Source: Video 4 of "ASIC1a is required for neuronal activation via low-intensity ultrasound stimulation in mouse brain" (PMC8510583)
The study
The authors apply low-intensity ultrasound to mouse brain and to cultured neurons, and test which mechanosensitive ion channels might be involved in any response.

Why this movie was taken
It repeats the micropipette stimulation test with a second type of calcium dye. Primary neurons cultured from neonatal mouse cortex, with no inhibitor mentioned, are loaded with Fura-2 AM and viewed by widefield fluorescence in one panel. Colour codes the Fura-2 340/380 nm ratio, which reports intracellular calcium: red is the highest ratio, purple the lowest. A micropipette near the cells guides ultrasound (400 mVpp input, 10% duty factor; this setting gives both ultrasound pressure and acoustic streaming). A dashed outline of the pipette tip appears in the movie while the ultrasound generator is on; the related still figure gives 4 s of stimulation. No clock or scale bar is visible in the supplied frames; frame interval and scale are not stated for the movie.

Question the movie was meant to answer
Does the calcium signal in cultured cortical neurons change in relation to micropipette-guided ultrasound, and if so when and where in the cells?

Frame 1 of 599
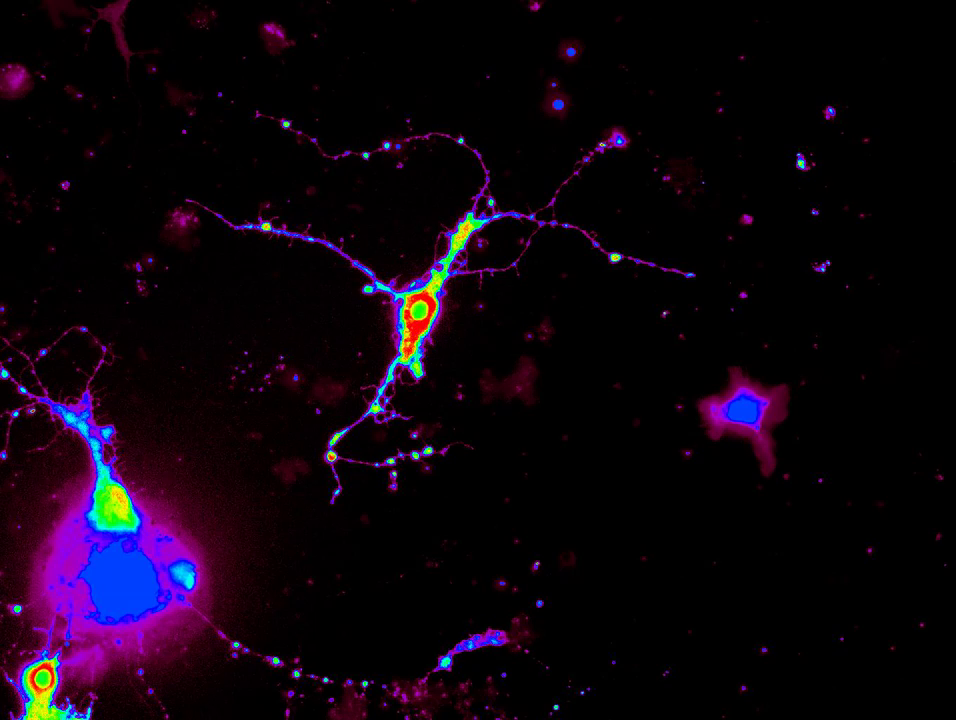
Cultured cortical neurons normally hold cytosolic calcium near 100 nM, thousands of times below the level outside, by pumping it out of the cell and into the endoplasmic reticulum. Opening voltage-gated, glutamate-gated or mechanosensitive channels lets calcium in, and internal stores can add more. Fura-2 reports the balance. The experiment asks whether pressure and streaming from the pipette can upset it, either by opening force-sensitive channels directly or through firing and transmitter release.

No pipette outline is present, so this is the state before stimulation. The central neuron has a tapering soma, a thick apical-type dendrite and thin branching neurites, some beaded, with fine side protrusions that are probably filopodia or immature spines. Its perinuclear cytoplasm already reads near the top of the scale, around a lower round region that is probably the nucleus; a neuron at the lower edge shows the same pattern. Thin neurites read lower, except at scattered varicosities. A broad, flat cell beside the lower-left neuron and an isolated stellate cell, possibly glia, read low, but the cores of both sit at one identical, featureless value. That probably means the detector is saturated in both excitation exposures there, so only their outer cytoplasm can report calcium.

The other differences may partly reflect background or dye trapped in organelles, and one frame cannot separate resting calcium from ongoing activity. Somata near the scale's ceiling may also hide further rises, so neurites could show a response more clearly.

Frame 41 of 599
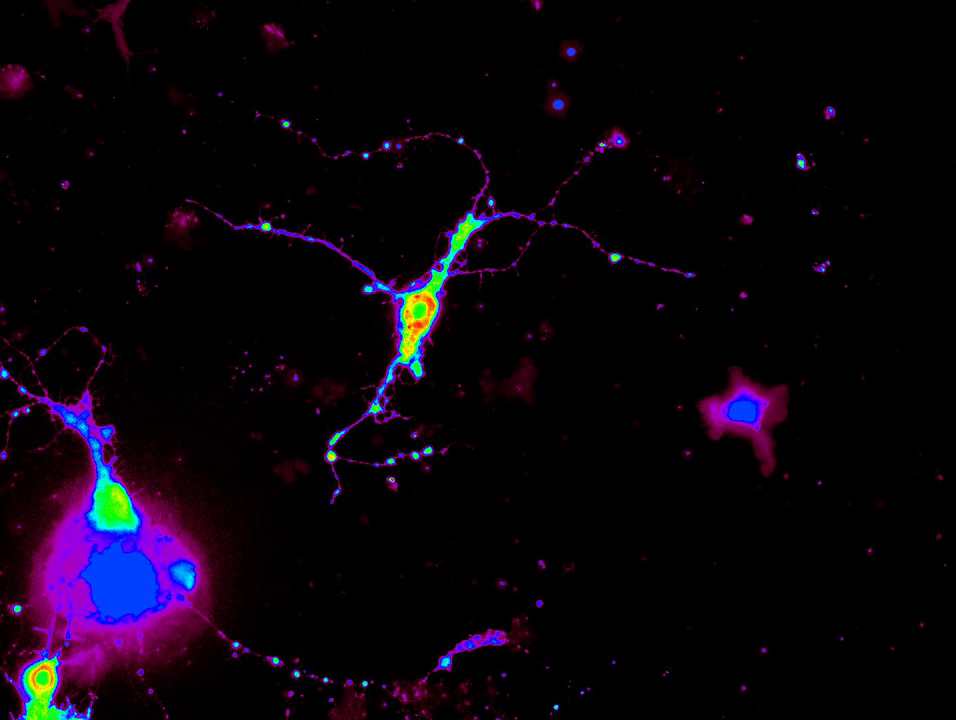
The neurons are drifting to lower readings before any stimulus, with no sign of firing. The central neuron's perinuclear cytoplasm falls gradually from the top of the scale to a middle-to-high level, and its thick dendrite follows. The neuron at the lower edge and the one beside the flat cell sink over the same frames. No pipette outline has appeared, so ultrasound is not the cause.

Calcium pumps in the plasma membrane and endoplasmic reticulum could produce such a fall if the cells were recovering from earlier activity or from the start of illumination. But the stellate cell, the haze around the flat cell and faint debris also dim slightly, so dye bleaching or a background drift that the ratio does not fully cancel is more likely.

No wave travels along the neurites, and their varicosities and fine protrusions stay in place. The sinking baseline leaves the central soma more room to show a rise, which would now have to reverse this trend.

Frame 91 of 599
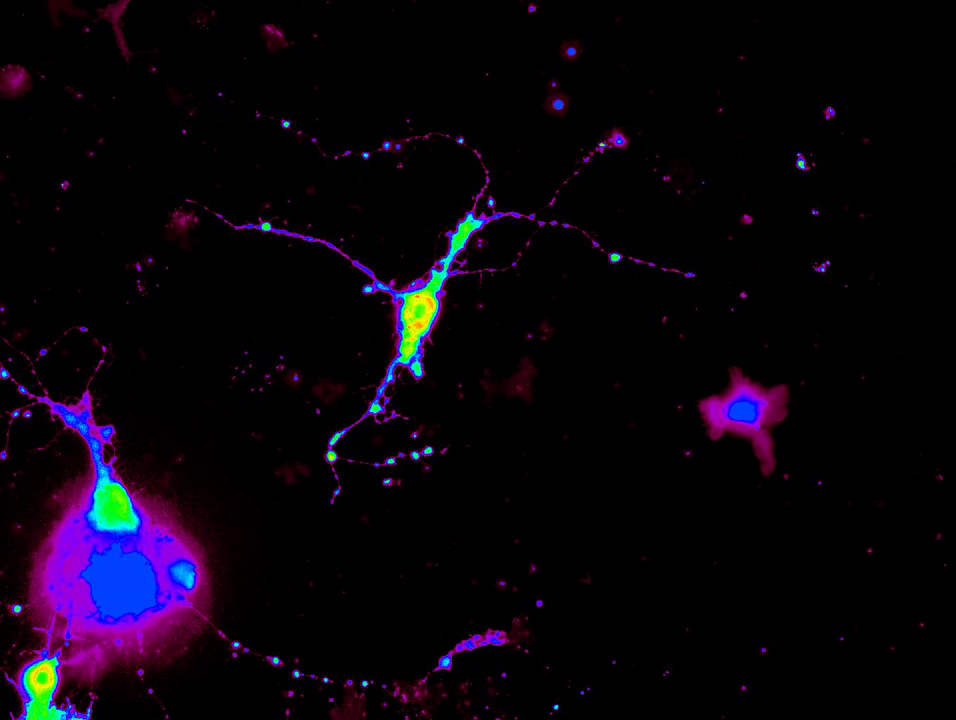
The neurons stay quiet, and their Fura-2 ratio keeps sinking slowly with no ultrasound outline present. In the central neuron the perinuclear cytoplasm loses most of its highest readings, leaving only small patches above the surrounding level, and the thick dendrite slips slightly. The neuron at the lower edge loses the top of its perinuclear ring, and the high patch in the soma beside the flat cell shrinks.

The probable nuclei behave differently: in both the central and lower-edge neurons the low centre edges upward while the ring around it falls, so the two begin to converge. The stellate cell's outer cytoplasm also creeps up. Opposite trends in parts of unstimulated cells suggest uneven bleaching or clipped exposures in thick regions more than calcium moving into nuclei.

The fall is smooth, with no spike followed by recovery, as firing or store release would usually give. Separate neurons sink together, which also favours dye or background drift. Calcium clearance in the neurons could still contribute, and the ratio alone cannot exclude it.

Varicosities hold their places and most of their signal, so neither beading nor retraction is evident. This gives a steady pre-stimulus trend: an ultrasound response should appear as an abrupt rise against it.

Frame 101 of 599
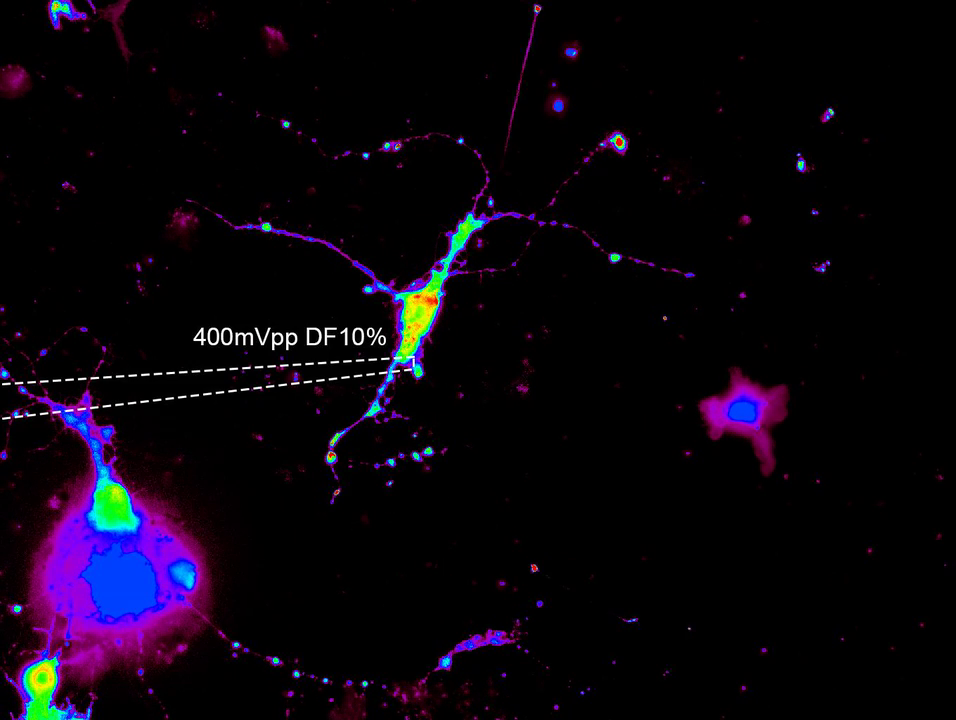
The central neuron's calcium begins to rise as ultrasound comes on. Its Fura-2 ratio is still at the sinking baseline a few frames earlier. In the first new image with the pipette outline at its base, most of the upper soma reads higher, including the probable nucleus, and the hottest patches lie at one edge near the dendrite's base. The rise is modest, and the flank away from the pipette and the tissue beside the side lobe read lower. The thick dendrite and the lower-edge neuron only reverse their decline slightly. In the neuron beside the flat cell the high patch moves from its side to its top, so displacement explains much of its small gain. The stellate cell's core is probably clipped, but its outer cytoplasm shows no step, which argues against a large field-wide shift in the ratio.

Streaming is also acting: loose fragments shift or vanish, and a straight strand appears beyond the upper neurites, probably loose material swept by the flow or streaked during the exposure. Calcium could be entering through force-gated channels, with voltage-gated channels amplifying it, as reported for cultured cortical neurons under focused ultrasound (PMC8789820); this frame cannot separate them or exclude stores. A bend varicosity and a distal swelling also jump to the top of the scale, but movement between the two excitation exposures could distort such small structures, so the wider somatic rise is the safer evidence.

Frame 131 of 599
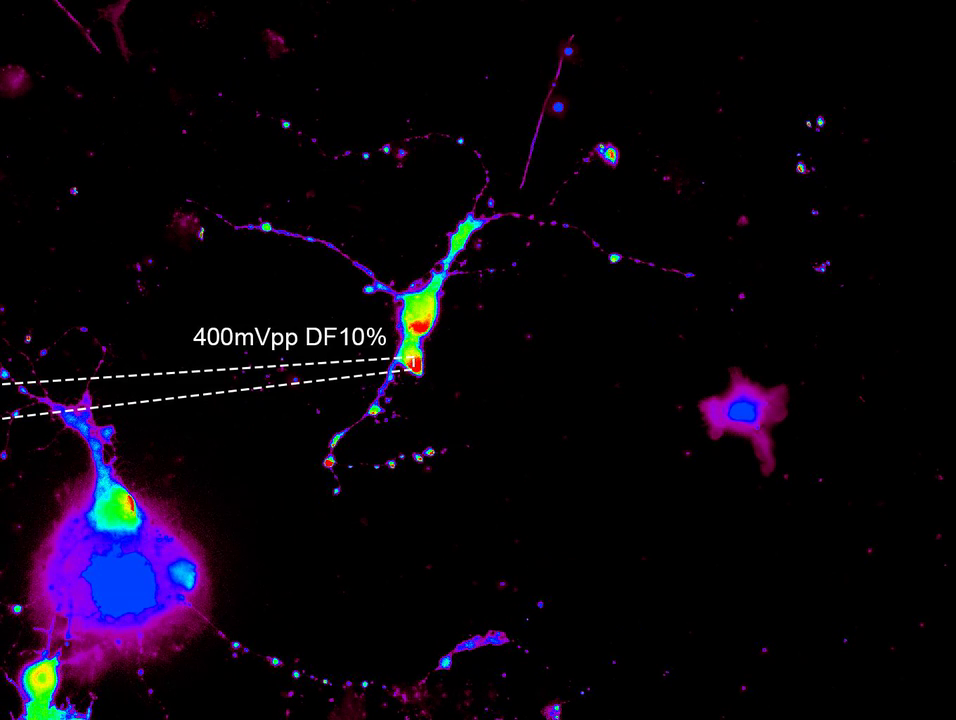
The central neuron's signal becomes focal, and its base changes shape, while ultrasound stays on. By the second image of stimulation the tapering base and its side lobe have merged into one broad, high-reading bulb beside the pipette, and the fine looped protrusions along the neurite leaving that base have broken up into dots. Then two compact peaks appear abruptly, in the lower soma and at the bulb's tip; the basal one enlarges. Meanwhile the upper cytoplasm falls to or below its pre-stimulus level, although the probable nucleus stays higher. The thick dendrite's slow decline remains halted.

Sustained entry through force-gated channels near the tip, or local store release, could hold such peaks against diffusion. However, flow is probably pushing the lobe against the soma and tearing or displacing the fine protrusions, so movement between exposures could create some of these sharp-edged peaks. The distal swelling cools, then flares again, just as several varicosities gain sharp-edged caps. The neuron beside the flat cell gains a peak along one side while losing signal on the other. Both patterns reinforce that caution.

The stellate cell's outer cytoplasm only continues its slow climb. The flat cell's outer cytoplasm climbs faster than before the stimulus, a possible weak glial response, but its clipped core and the shifting haze beside it make that uncertain.

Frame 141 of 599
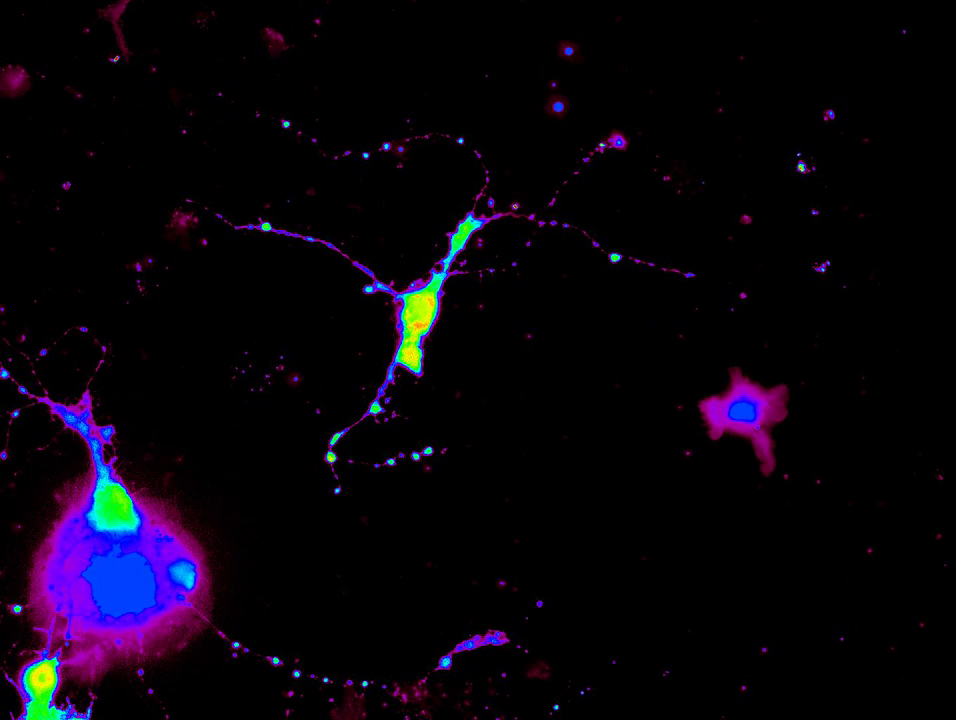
The central neuron's sharp peaks disappear as ultrasound goes off, and its soma settles near its pre-stimulus level. With the pipette outline gone, the hottest spots in the lower soma and base fall and the upper soma climbs back slightly. The upper cytoplasm is then about where it was before stimulation, only a little above where the earlier decline would have taken it. The probable nucleus and the reshaped base remain clearly higher. The thick dendrite begins to slip again.

The neuron beside the flat cell also loses its one-sided peak as its soma shifts slightly back, and the bend varicosity drops from the top of the scale as it moves. This pairing of repositioning with lost peaks suggests that flow has stopped and the tissue is recoiling, strengthening the view that many sharp peaks were movement artefacts. Closing channels and diffusion from real entry sites could also even out the signal. The recoil is incomplete: the base stays a broad bulb and the fine looped protrusions beside it do not return.

The remaining elevation could be calcium that pumps have not yet cleared. In the base, though, merged and perhaps thicker cytoplasm also contributes, so the evidence for a lasting calcium rise is modest. The stellate cell's outer cytoplasm shows no step, while the flat cell's rise slows.

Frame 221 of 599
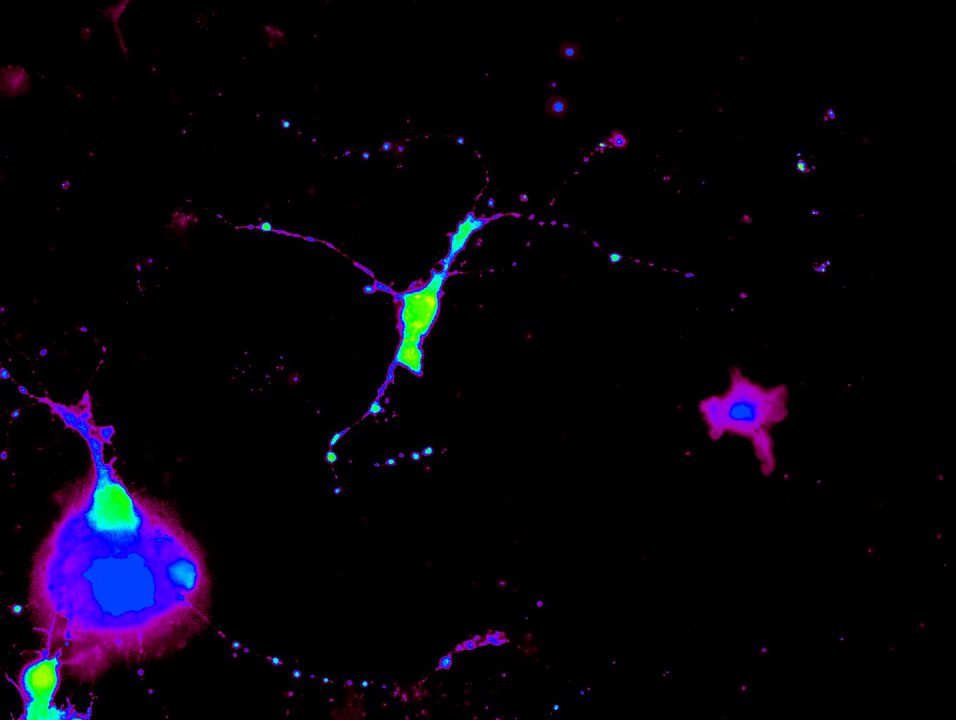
The neurons show no new rise after the stimulus, and the central neuron resumes the smooth decline that preceded it. Its soma and base fall together from high to middle readings, leaving only weak patches in the upper soma, and the thick dendrite slips with them. There is no sign of repeated firing or continued large entry.

Plasma-membrane and endoplasmic-reticulum pumps, sodium-calcium exchange and mitochondria would all help remove any calcium gained. Apart from a slightly larger drop just after ultrasound ends, however, the soma falls only slightly faster than before stimulation, and the lower-edge neuron falls at a similar rate although it barely responded. Thin neurites and faint debris also dim. Most of this decline is therefore probably the continuing drift, with any clearance hidden inside it.

The outer cytoplasm of the stellate and flat cells keeps rising slowly, and the lower-edge neuron's probable nucleus rises before it too begins to fall, so the drift is not one uniform field-wide loss.

The main neurites and varicosities stay in place, but the central neuron's base keeps its bulbous form, so the mechanical change there is lasting.

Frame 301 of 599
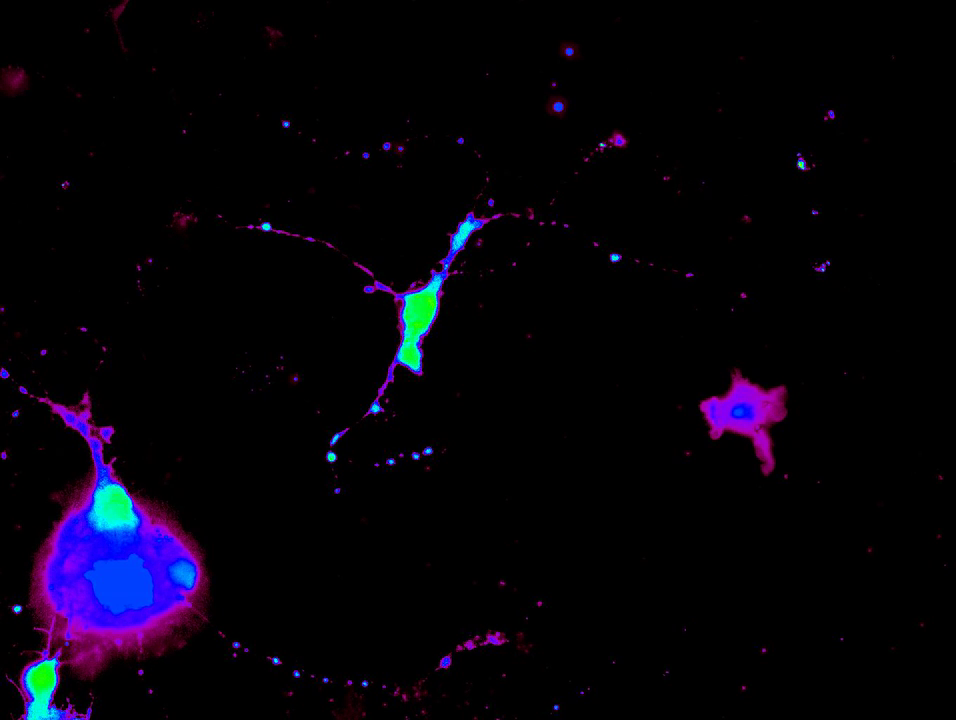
The neurons remain quiet, and the continuing fall still looks like baseline drift more than recovery from ultrasound. With no pipette outline present, the central neuron's soma loses its last weak patches and settles to an even middle reading. Its thick dendrite, which barely responded to the stimulus, also drops clearly, as do the lower-edge neuron and the one beside the flat cell. Pumps may still be removing some residual calcium, but clearance of the ultrasound-evoked load does not explain a decline in places that took up little.

Gradual Fura-2 bleaching could lower the ratio this way, because unequal bleaching under the two excitation wavelengths and errors in background subtraction both distort it (PMC7322130). The stellate cell's probably clipped core shrinks as its signal comes back within the detector's range, while its outer cytoplasm rises slightly, so its two regions cannot be read as a calcium shift between them.

Thin neurite stretches fade between varicosities that stay in place, so the processes are probably dropping below the display range rather than retracting. No delayed calcium wave or overload appears.

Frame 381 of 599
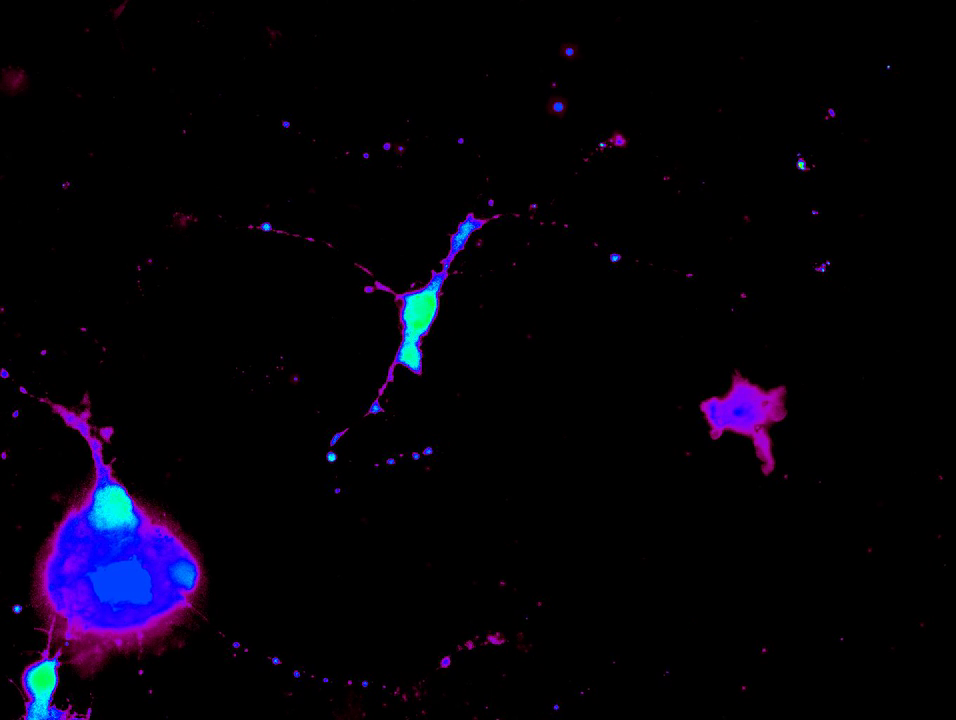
The neurons remain quiet long after ultrasound, and their Fura-2 ratio keeps sliding without a spike, wave or rebound. The central neuron's base, which faced the pipette and carried a sharp peak during stimulation, reads slightly lower than the upper soma. A lasting membrane tear or stuck-open channels there would probably hold calcium up, so this argues against persistent local entry, even though the base keeps its bulbous shape.

The decline is again shared: the thick dendrite drops, the neuron beside the flat cell loses most of its highest area, and the lower-edge neuron sinks with them. In the stellate cell the last of the uniform core fades while the outer cytoplasm holds or rises a little, so its regions converge. The flat cell's core keeps its fixed value but shrinks by about a quarter. Cores that hold one value and then give way from the edges inward fit bleaching dye coming back within the detector's range, rather than steady calcium. Bleaching and a growing share of background therefore explain more of the decline than pumps still clearing a stimulus load, though slow calcium removal in the neurons cannot be excluded.

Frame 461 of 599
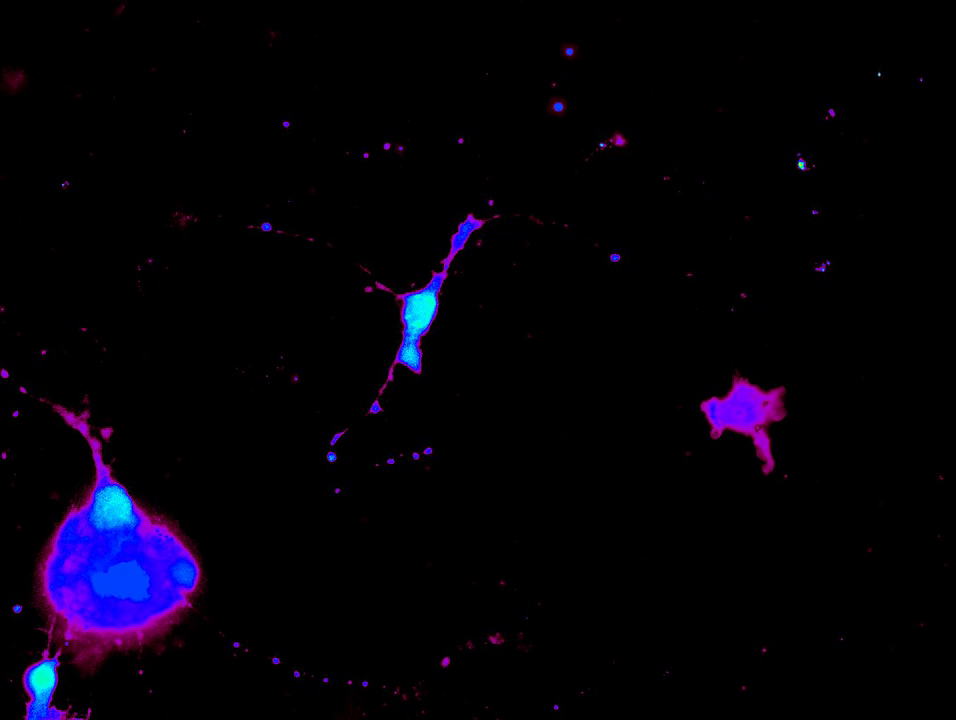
The neurons remain quiet, with no late calcium response to ultrasound. The central neuron's soma slides smoothly from middle to lower-middle readings, with its base still below the upper soma, and the dendrite sinks with it. The lower-edge neuron and the one beside the flat cell follow at a similar pace, without a spike or wave.

The central soma is far below the level I noted just before stimulation. Pumps clearing an evoked load should bring calcium back toward rest, not well beyond it, so most of this late fall is probably drift in the dye signal, although a true fall in resting calcium is possible. The stellate cell's centre has merged with its periphery now that its core is no longer clipped, and its outer cytoplasm begins to slip too.

The flat cell offers no steady reference: its uniform, jagged-edged central patch, which would hide calcium changes, shrinks by roughly another quarter as if bleaching.

Varicosities dim in place, so the neurites show no obvious retraction.

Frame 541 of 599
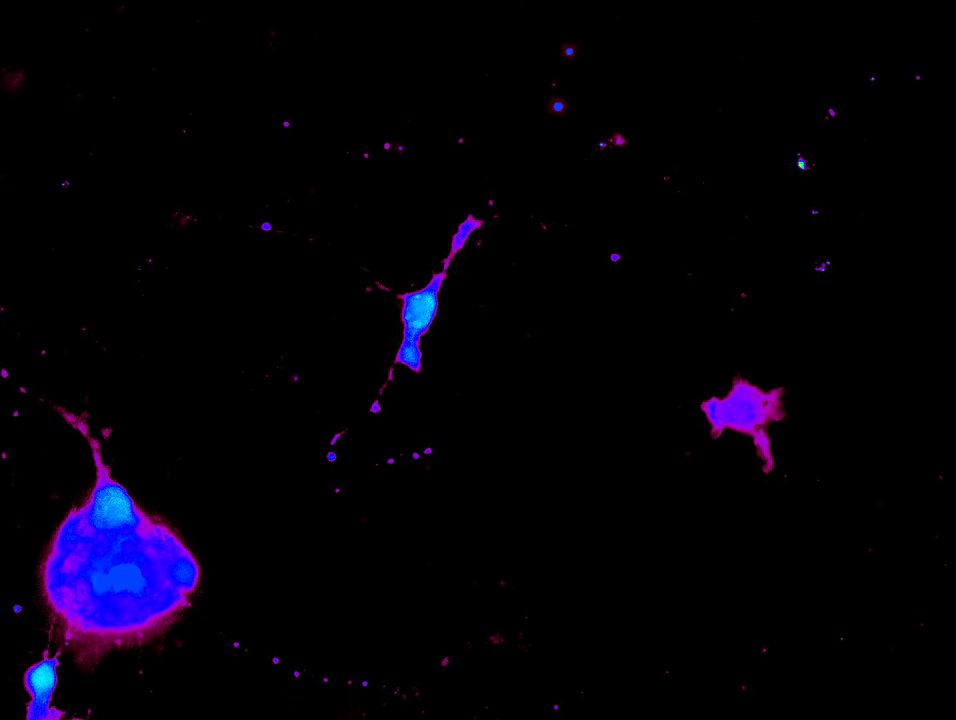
The neurons stay quiet, and their Fura-2 signal keeps drifting down with no late response to ultrasound. The central neuron's soma and base lose more of their remaining middle readings, and the lower-edge neuron and the one beside the flat cell sink with them, smoothly and without a spike or wave. If pumps were simply restoring resting calcium, the fall should level off, but no plateau is evident.

Thin neurites beyond the dendrite nearly vanish while their varicosities dim in place. Since a true ratio should not depend on thickness, this fits bleaching dye contributing less against the background, so the processes have probably faded from view rather than retracted. The flat cell's possibly saturated patch shrinks further, as bleaching would predict, and the stellate cell changes little.

A slow fall in resting calcium remains possible, but these late readings are a poor measure of recovery from the evoked rise.

